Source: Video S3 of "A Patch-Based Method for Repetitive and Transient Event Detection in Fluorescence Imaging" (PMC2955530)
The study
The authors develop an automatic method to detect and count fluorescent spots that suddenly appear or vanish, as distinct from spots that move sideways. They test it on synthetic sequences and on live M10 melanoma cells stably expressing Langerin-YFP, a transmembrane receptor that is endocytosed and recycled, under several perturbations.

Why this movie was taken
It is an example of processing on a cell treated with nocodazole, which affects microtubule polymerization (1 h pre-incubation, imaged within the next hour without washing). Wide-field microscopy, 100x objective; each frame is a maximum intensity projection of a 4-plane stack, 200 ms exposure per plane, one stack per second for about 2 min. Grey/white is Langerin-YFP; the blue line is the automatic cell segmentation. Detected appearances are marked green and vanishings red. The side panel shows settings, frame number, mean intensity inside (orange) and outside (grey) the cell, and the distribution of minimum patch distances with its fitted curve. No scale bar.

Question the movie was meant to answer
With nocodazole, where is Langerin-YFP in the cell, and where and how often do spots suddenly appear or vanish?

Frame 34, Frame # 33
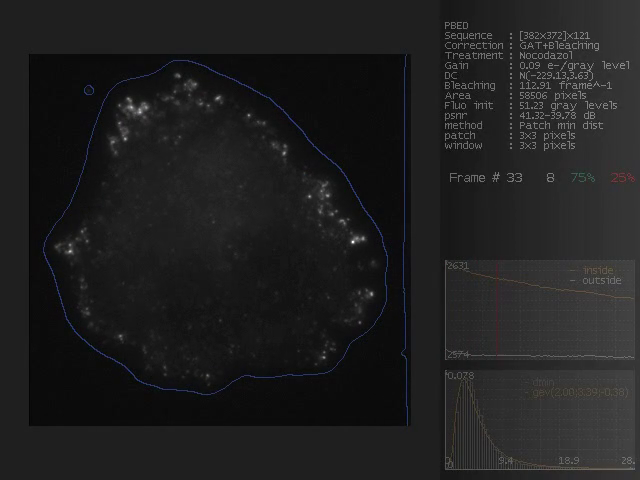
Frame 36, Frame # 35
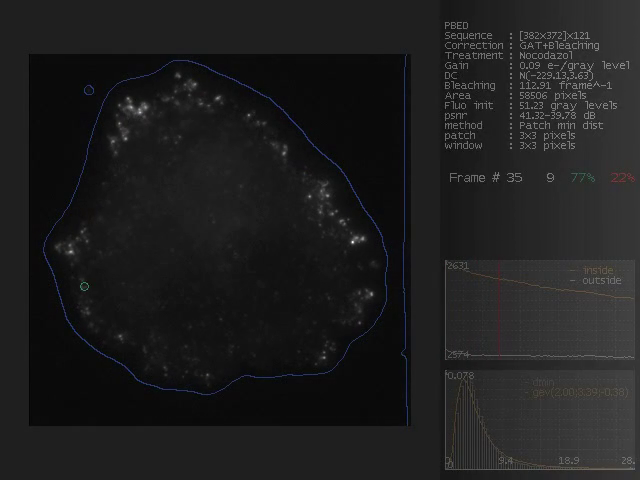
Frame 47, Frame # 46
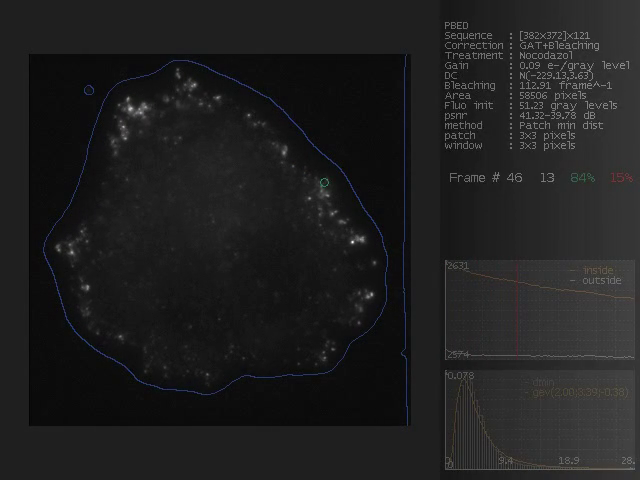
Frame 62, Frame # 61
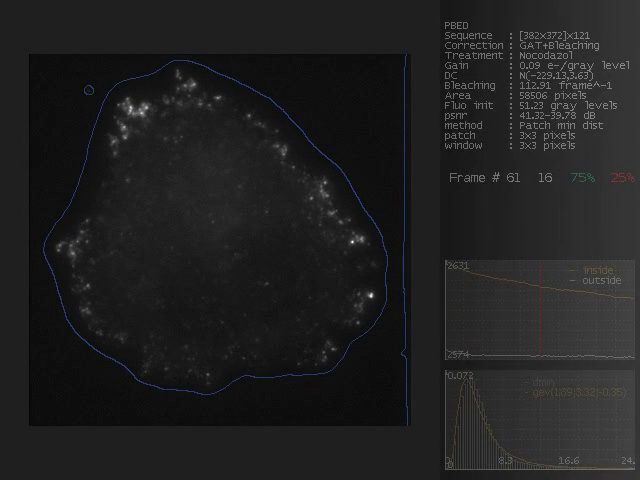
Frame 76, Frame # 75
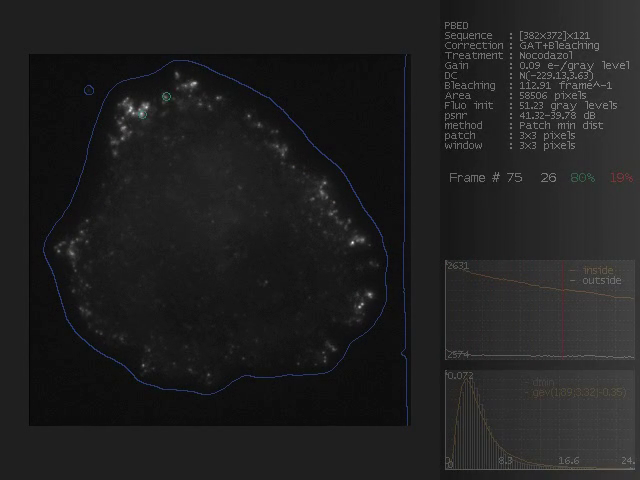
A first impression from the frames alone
An endosome divides, and its daughter carrier moves outward and collapses into a faint patch. Per the notes, the compartment that brightened four- to five-fold after clock 35 divides at 47. The smaller part curves toward the edge over about 4% of the cell width by 53, and its point signal becomes a faint patch within a second. This is the movie's best complete sequence of receptor gain, division, outward movement and possible fusion, in a cell treated to remove microtubules. Actin-based movement, diffusion or a surviving microtubule could supply the motion. The faint patch fits fusion or defocus.

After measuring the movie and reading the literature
Receptor-filled blob splits; moving piece abruptly fades
In one event in one nocodazole-treated cell, a bright receptor-filled compartment near the edge gives off a spot holding about a quarter of its signal, which travels a short way outward and fades within about two seconds into a faint patch, but the images cannot say whether it fused with the surface, left focus or simply dispersed.

What cannot be tested comes first. Fusion, loss of microtubules and the track under the carrier need raw planes, a fusion reporter and tubulin and actin labels, none available. The count is one event in one nocodazole-treated cell.

Langerin-YFP recycles between endosomes and the surface; here its compartments line the rim. The first reader singled out one that seemed to divide and send a carrier outward.

The sequence itself is real. A faint ring-like structure brightens about fourfold within three seconds after frame 35 and stays bright for about ten. Two lobes become visible, and at frame 48 a compact spot is resolved. As it clears the parent, the parent window loses 805 units and the spot holds 802, about 28%. So one bright object became two; two touching vesicles parting would look the same. The spot keeps its core brightness over six frames while curving outward, 14 px of path and 11 px net in all. Its path is straighter than most random walks with the same steps (p=0.026), but this is one selected track.

The ending is more ambiguous than reported. The peak falls by a quarter while the spot is still compact, then within a further second it becomes a low, wide patch lasting about seven seconds with about half the light. A faint strand from the parent enters the same place, a weak spot was already there, and a second small spot left downward, so the patch cannot be assigned wholly to the carrier. An equal patch step occurs in 2.2% of random rim boxes. The proposed test, constant light with growing width, cannot separate fusion from defocus in wide field, and here the sum depends on the fit. The stack has four planes 0.3 um apart, so exit from focus is a strong rival. A bright mobile spot also vanishes abruptly in an untreated cell, and candidates occur in three of three other wide-field movies, so nothing ties the loss to nocodazole.

The movie's own detector rings the daughter as vanishing at frame 50, while it is moving, and counts nothing at the real loss.

The source paper discusses fission, fusion and 'packing and unpacking' in general, uses this movie for peripheral redistribution, and says it cannot follow the fate of vanishing spots. Its only nocodazole figure gives event rates. The nearest paper opened, PMC5525284, catalogues 4,223 Langerin fusions in the same line. What is left is the joined sequence, seen once. I judge it a real single example of a familiar kind, with fusion about 45% likely.

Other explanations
Fates of the carrier, sharing 100% with fusion (45%):
1) Leaves the stack or defocuses: about 35%. For: only four planes 0.3 um apart; abrupt loss of a mobile spot in untreated S2. Against: residual is lumpy and off-centre, not a round blur, and lasts. Constant summed light cannot decide in wide field: a defocused spot also keeps its light while widening.
2) Dissolves into or merges with another faint compartment or the strand from the parent: about 20%. For: the strand and a pre-existing spot occupy the patch. Against: the spot arrived from another direction.
First step:
3) Two vesicles in contact separate, no fission: about 40%. For: lobes at frames 43-47. Against: nothing decisive.
Motion:
4) Diffusion rather than transport: about 30%. p=0.026 on one selected track.
Whole:
5) Display, compression or bleaching artefact: under 5%. The event survives normalisation. The overlay ring contaminates frame 50 only.

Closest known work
PMC5525284 (opened, passages; nearest): same M10 Langerin-YFP line; 4,223 Langerin fusion events in TIRF with release then lateral diffusion, often slow release. Same: spot becoming a spreading patch. Differs: TIRF; nocodazole, a parent compartment or division not mentioned in passages read. Left as new: only the joined sequence (gain, separation, short movement, loss) in one nocodazole-treated cell.
PMC2955530 (source, opened): see above.
PMC2533098 (opened, passages): Myosin Vb as actin tether on peripheral transferrin endosomes, possibly holding the parent during fission, with possible peripheral transport. Differs: cargo, cells, no such event.
Abstracts only: PMC3618057 (cytosolic-YFP Langerin puncta), PMC9359993 (kiss-and-run at sorting endosomes), PMC4571095 (fusion of transferrin-receptor recycling vesicles).

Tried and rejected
Gaussian-fit 'conservation' (579, 589, 537 at frames 54-56) looked like a fusion signature, but changing fit radius and background gives 336-725 at frame 55 and 316-769 at frame 56, and unbounded values later: rejected. A diffusion coefficient from sigma growth: rejected, because parent material enters the patch. Control-spot widths were unstable too, as the spots sit in clusters. Residual fraction after disappearance across movies: rejected, because it gives -0.02 for the target itself and so fails its positive control. A first automatic search missed the target and was replaced by one that finds it; its counts are not read as a drug effect: linking errors, contrast-dependent thresholds, and very few cells.

